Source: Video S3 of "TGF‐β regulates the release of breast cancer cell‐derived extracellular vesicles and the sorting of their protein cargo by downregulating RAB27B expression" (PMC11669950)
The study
The authors ask whether the cytokine TGF-β affects the release and protein content of extracellular vesicles from cultured human breast cancer cells, and whether RAB27B, a small GTPase involved in vesicle trafficking, has a part in this.

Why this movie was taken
It belongs to a set of three (Videos S3-S5) used to track CD63-labelled compartments in vehicle-treated, TGF-β-treated and RAB27B-knockdown cells. From the order in the text this one is probably the vehicle control, but the file does not say so. The cells are probably MDA-MB-231. Red is mScarlet-CD63; CD63 is used here to follow multivesicular bodies (MVBs), whose internal vesicles can be released as exosomes. Single panel, live TIRF microscopy with inclined (HILO) illumination, 100x lens, 37°C. Treatments were given for 2 days before imaging. The methods state 5 frames per second; the file has 300 frames, so about 1 min if none were dropped. No clock or scale bar is visible.

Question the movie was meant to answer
How do the CD63-labelled compartments move in these cells, and how fast?

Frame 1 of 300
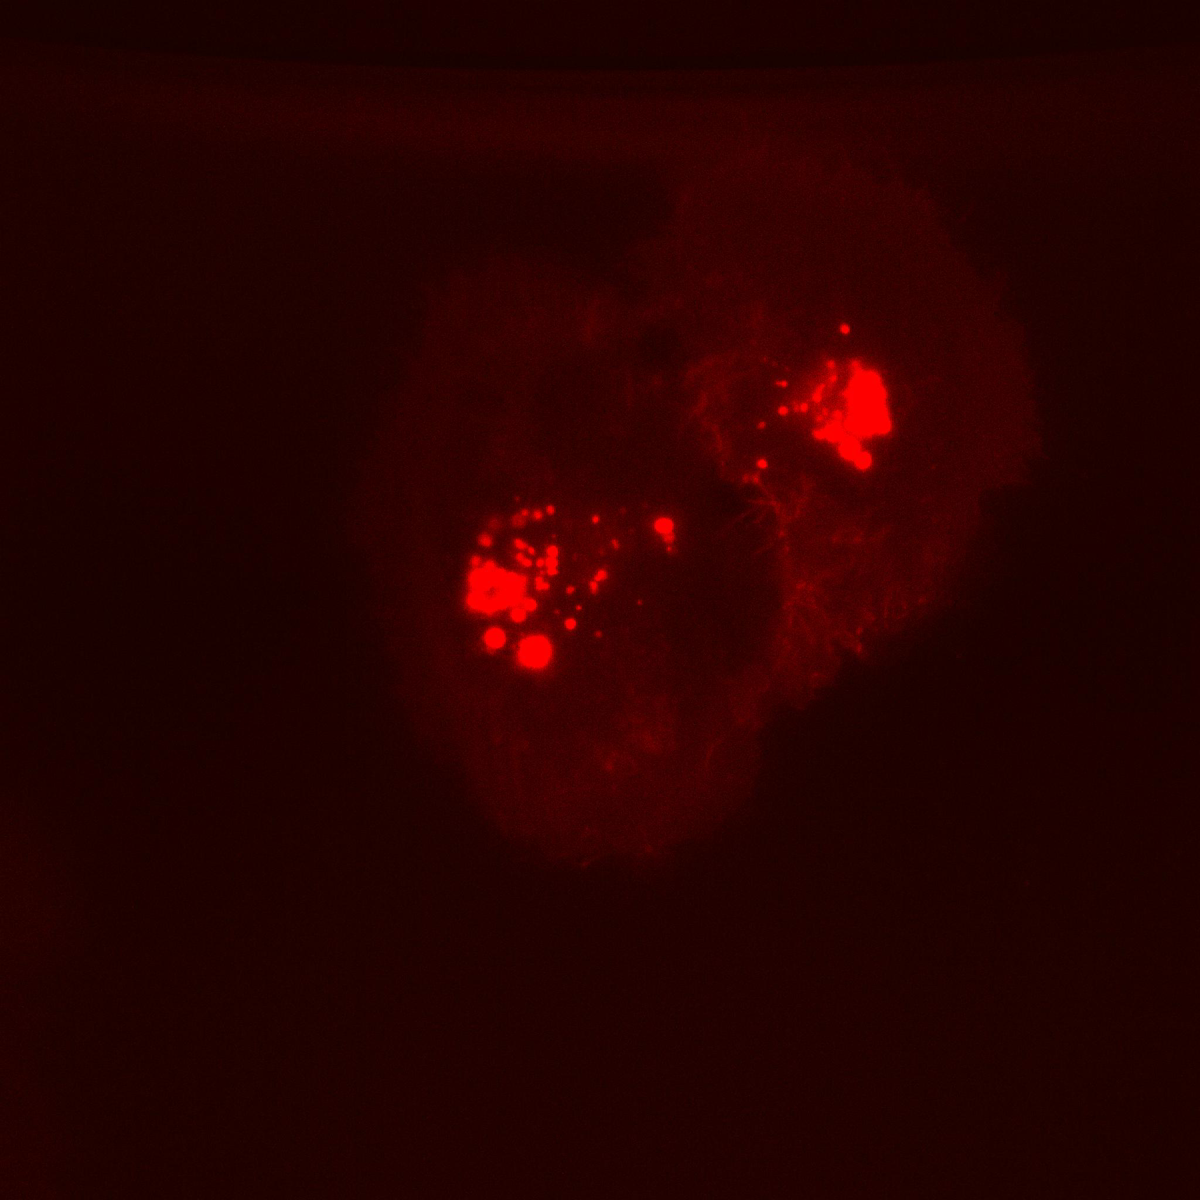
Two neighbouring breast cancer cells carry most of their mScarlet-CD63 in late endosomal compartments, the pool that includes MVBs. CD63 is a tetraspanin that also reaches lysosomes, so the label alone cannot say which compartments would release exosomes and which would degrade their contents. In other cells, dynein carries such organelles along microtubules toward the cell centre, kinesins carry them outward, and RAB27 proteins help hold secretory MVBs near the plasma membrane before fusion. The movie tests how far and how fast these compartments travel, a baseline for TGF-β treatment or RAB27B loss if this is the vehicle control.

At the start, each cell keeps most of its CD63 in one dense cluster, probably gathered near the microtubule-organising centre, with smaller separate compartments scattered to one side. These are the likelier candidates for long runs, since the clustered organelles are crowded together. The lower cell also holds a few large, round compartments, perhaps formed by endosome fusion or swollen by CD63 overexpression; saturation exaggerates their size. A weaker CD63 signal spreads across both cells and picks out fine, branching processes where they meet, consistent with some CD63 at the plasma membrane. Few bright compartments lie at the cell margins, and one frame cannot yet show transport or release.

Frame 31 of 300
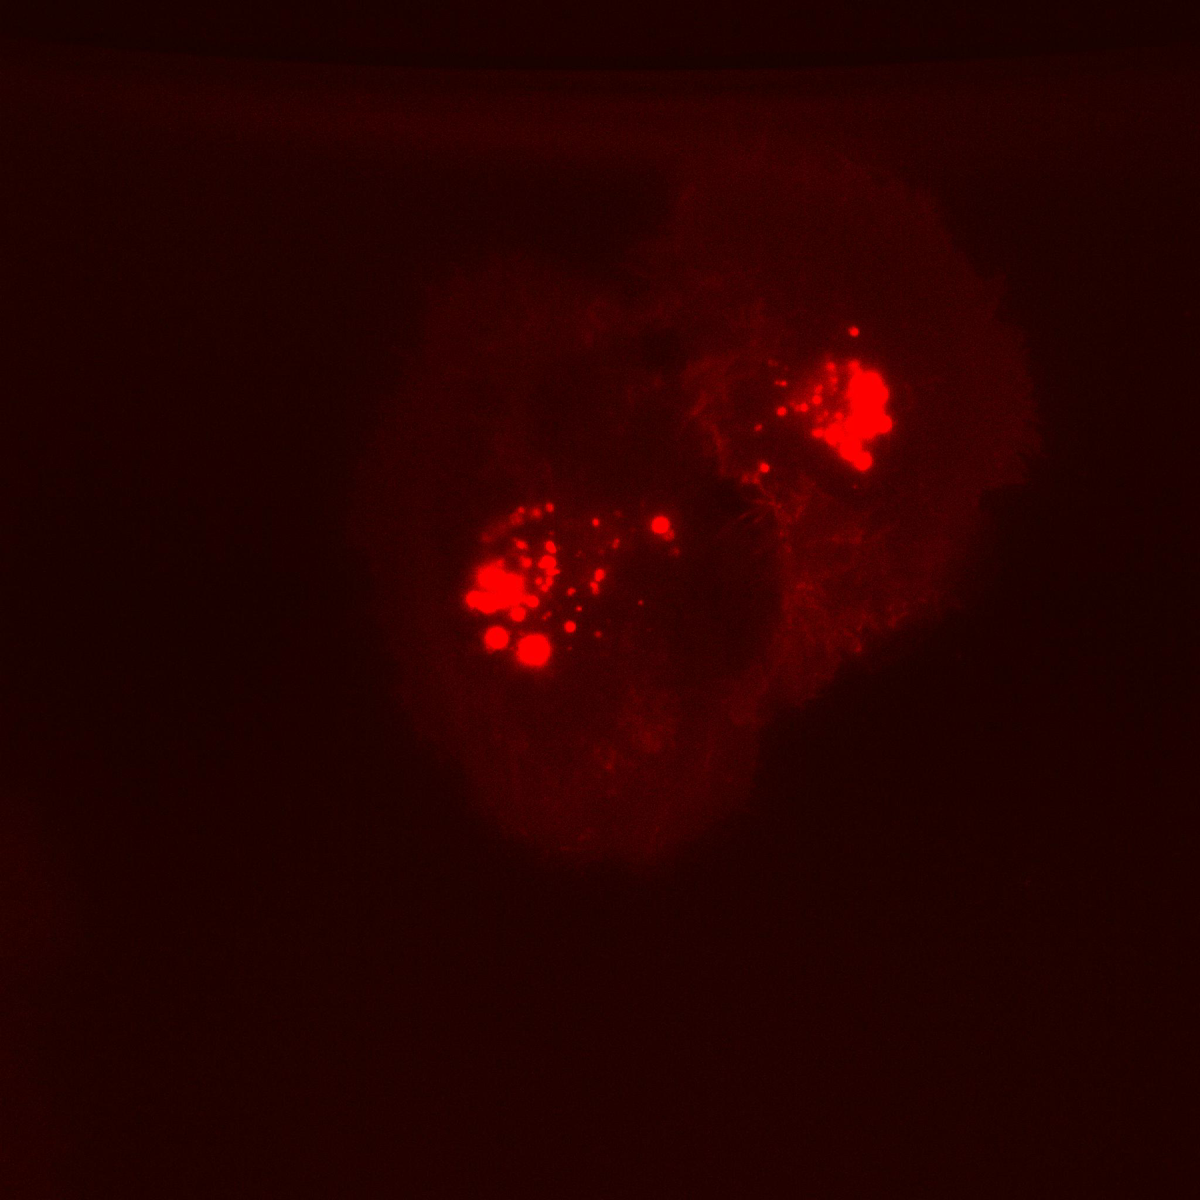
The late endosomes jostle and regroup over about 6 s, while one faint carrier already travels much farther. In the lower cell, the crowded CD63 cluster changes most: the gap at its centre fills within about 4 s, and its outline later breaks into new lobes, so its organelles are not locked in place. Saturation hides whether any of them fuse or simply overlap. Beside it, small compartments trade neighbours, while most outlying ones and the large round ones end within about a diameter of where they began, probably held by opposing motors, tethers and crowding.

A small, dim CD63 compartment from the outer cytoplasm runs inward for about 4 s. It covers roughly ten of its diameters, passes close to the largest compartment and stops short of the cluster. Such a sustained run suggests microtubule transport, and its direction would fit dynein if microtubules radiate from the cluster region. So a faint carrier, rather than one of the brighter scattered compartments, makes the first long run.

A separate compartment above the cluster is no longer distinct by the end, and a faint elongated CD63 signal lies nearby. It may have joined the cluster, moved out of the illuminated layer or stretched; nothing here shows release.

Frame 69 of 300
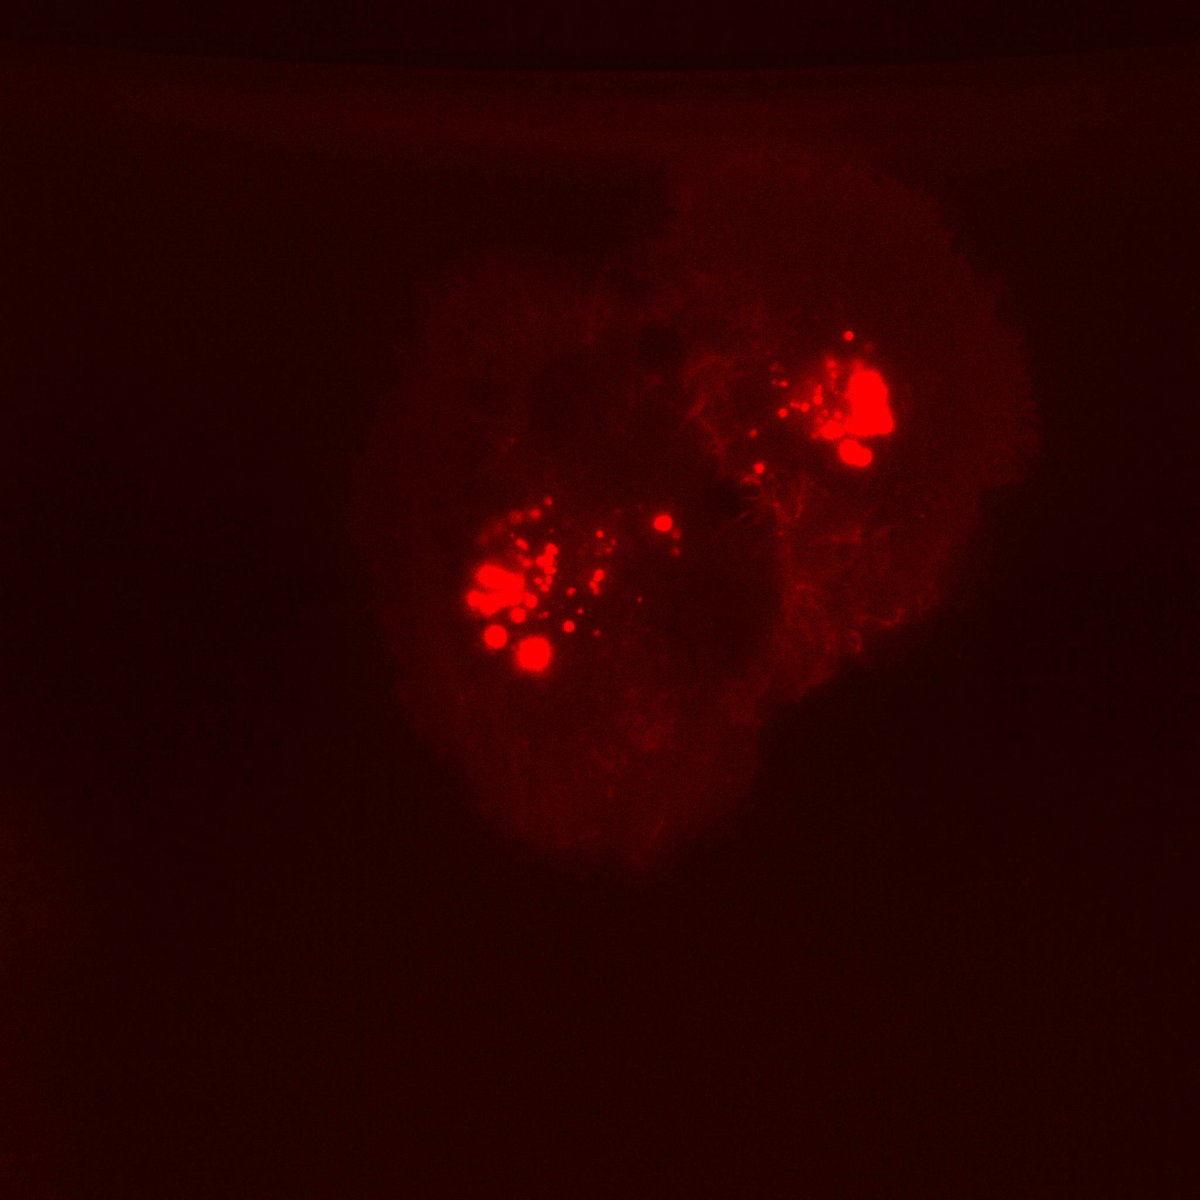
The bright late endosomes stay mostly confined over these 7 to 8 s, and the upper cell's cluster shows the clearest rearrangement. It draws into a more compact mass, and around the middle of the interval an elongated group at its lower edge becomes distinct, with a gap opening between them. Neighbouring organelles being pulled apart, probably by motors, would explain this more simply than fission of one organelle, though saturation hides any membrane link.

Faint carriers travel farther. Beside that group, a small CD63 compartment pauses for about a second, then runs outward toward the upper cell's margin, covering about seven diameters in little over 1 s near the end. In the lower cell another creeps about five diameters outward. The fast run fits a microtubule motor, and its direction would fit kinesin if microtubules radiate from the cluster.

In the lower cell, the cleft between the cluster's lobes deepens while the big round compartments barely shift. Many small compartments nearly hold their places, suggesting tethering, crowding or balanced motors, although one outlying compartment ends one to two diameters away and a close pair beside it comes apart. Nothing here looks like release.

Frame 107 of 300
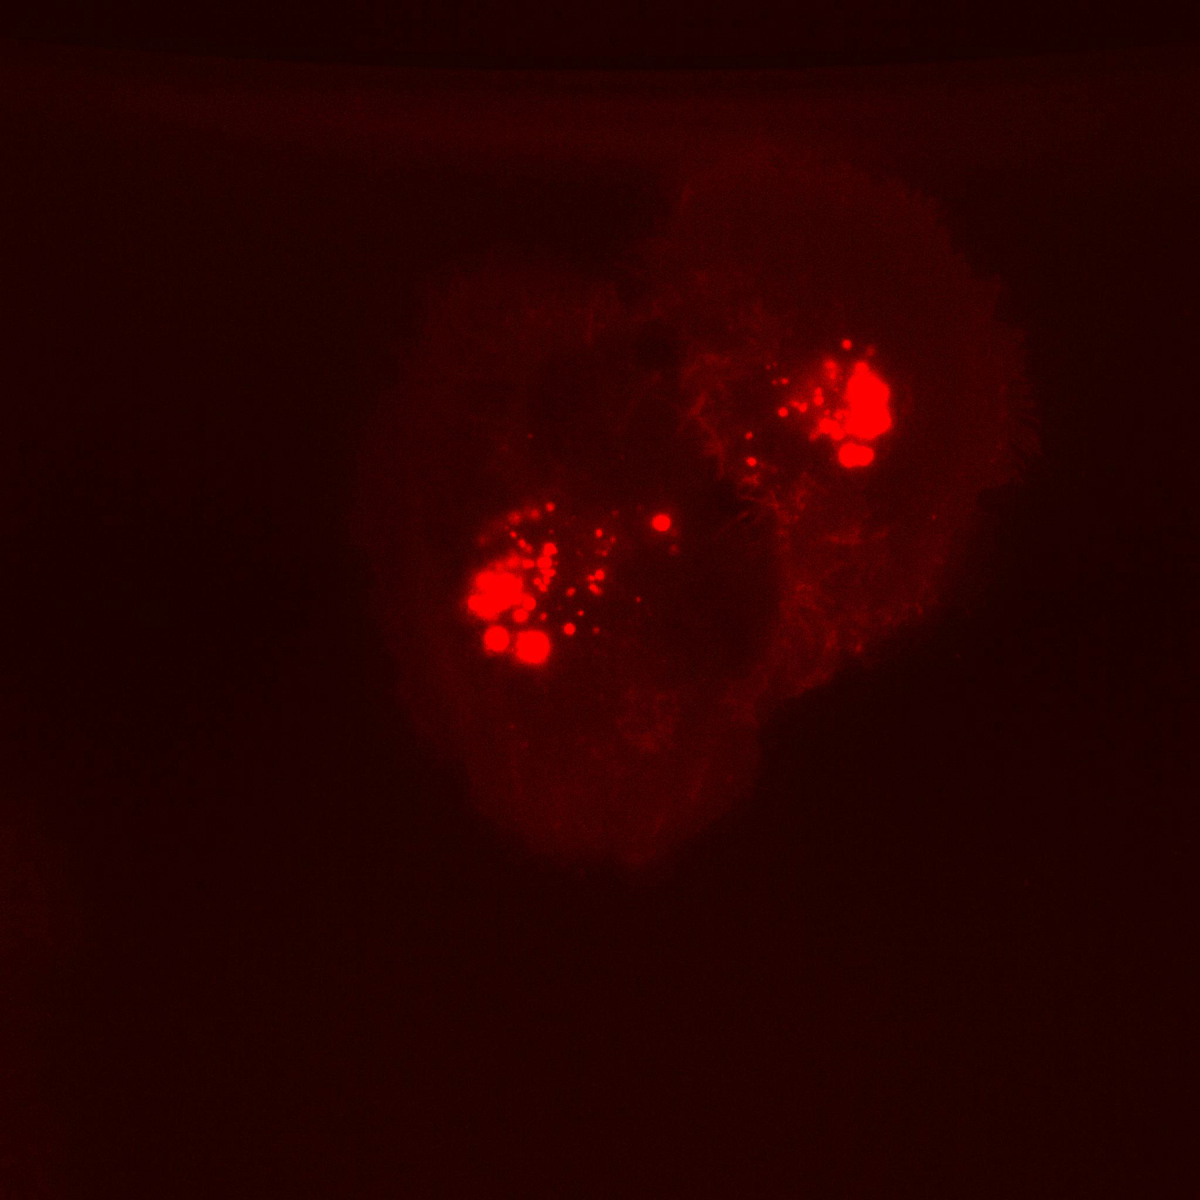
The late endosomes keep regrouping locally over these 7 to 8 s, with a few directional shifts late on. In the lower cell the cleft between the cluster's lobes closes almost completely by the end, so the lobing was temporary; saturation still hides whether membranes fused or just overlap. The largest round compartment, nearly still earlier, creeps toward the cluster by about a fifth of its diameter. The cluster's upper edge draws back toward it, so whole-cell drift is an unlikely cause. Motors, or pulling and pushing by neighbours and cytoskeleton, could do this.

In the upper cell, the compartment above the cluster and one near the cell contact hold still, then each shifts by about its own diameter in the last 4 s or so, the first toward the cluster. A fainter CD63 carrier beside the cluster moves about four diameters away from it in under 2 s, while the carrier that had just run toward the margin now stays within a couple of diameters. Such pause-and-run behaviour fits intermittent motor engagement. The elongated group now looks two-lobed, and its gap from the cluster persists, consistent with separate organelles. No compartment shows a release event.

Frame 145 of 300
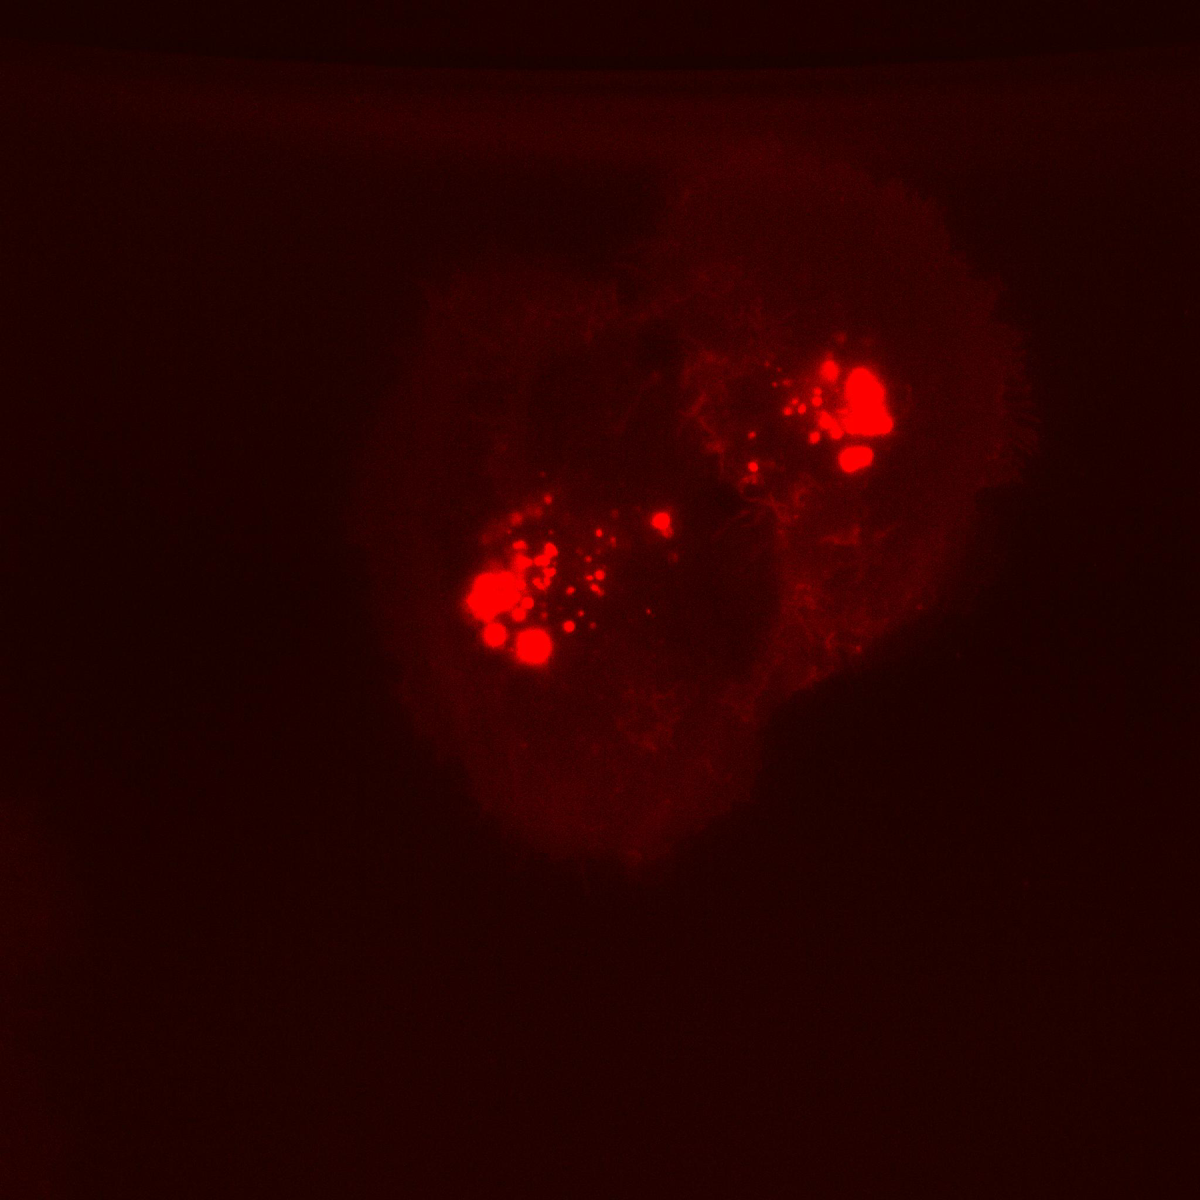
The larger late endosomes mostly regroup through contacts and short moves over these 7 to 8 s, while small outlying carriers make clear runs. In the lower cell, a compartment in the outer cytoplasm moves steadily inward for about 4 s, covering about six diameters, then rests. In the upper cell, one that had been waiting near the margin runs about seven diameters along a curved path in under 2 s. Nearer the lower cell's group, a small, lone compartment hops about two diameters away from the cluster, then stays put. Runs separated by pauses fit intermittent engagement of microtubule motors.

A small CD63 compartment comes up against the bright isolated one beside the lower cell's main group by mid-interval and is still attached at the end. In other cells, late endosomes and lysosomes tether, then exchange contents briefly or fuse; here only lasting contact is visible, and overlap in depth is possible. The lower cell's cluster rounds up and its smaller large compartment shifts until it touches the cluster, while the largest one has nearly stalled.

In the upper cell, the topmost compartment dims over about 1 s as another becomes distinct at the cluster's edge. Because it drifts, blurs and partly returns, a change in depth explains this better than release.

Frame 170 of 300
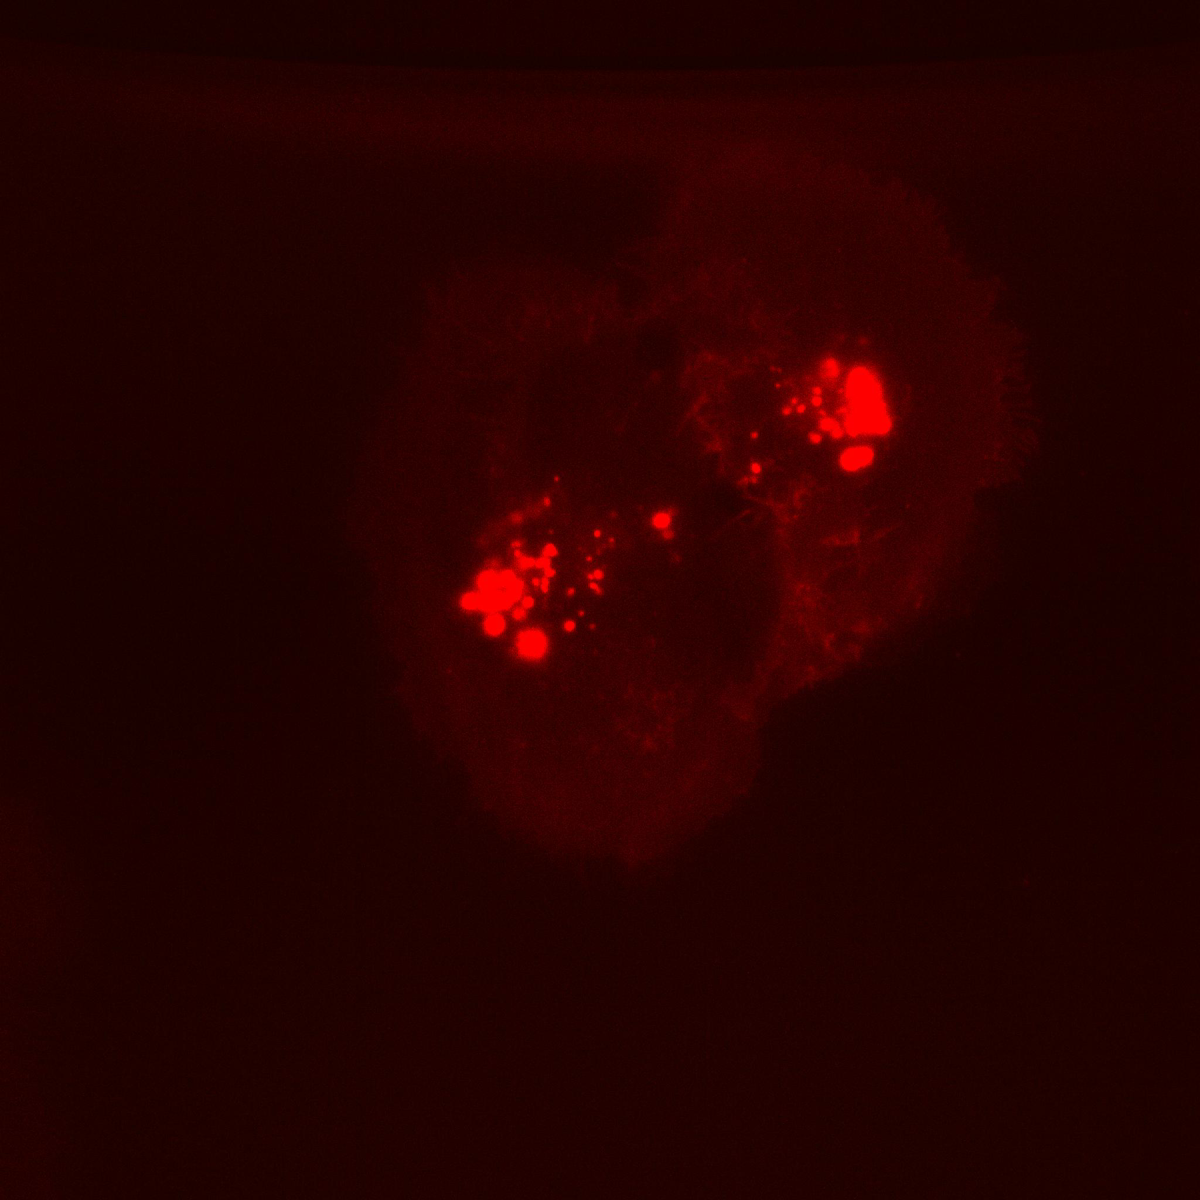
A small CD63 compartment makes a fast run over these 5 s and may then fuse with the plasma membrane. The lone compartment beside the lower cell's group creeps, then covers about four diameters in 1 s, visible at every step, so motor transport is more likely than loosened tethering. At the end of the run, its sharp signal gives way within about 0.2 s to a patch nearly twice as wide. The total signal is unchanged at first, then roughly halves. The patch stays in place and is still faintly present at the end, while neighbouring compartments stay sharp.

This would fit fusion with CD63 spreading in the membrane, and mScarlet would not need to flash. A sudden move deeper into the cell could look similar, so release is possible but not shown. A second, dim carrier passes beside the isolated compartment, covering about nine diameters in 2 s or so.

The lower cell's cluster loosens: a lobe bulges from its outer side within the first second or two and persists, while a cleft opens along its upper edge. Its earlier rounding was therefore temporary packing, not completed fusion into one body. The smaller large round compartment moves further against the cluster, and the largest shifts toward it. The isolated pair stays in contact, and the upper cell's cluster barely changes.

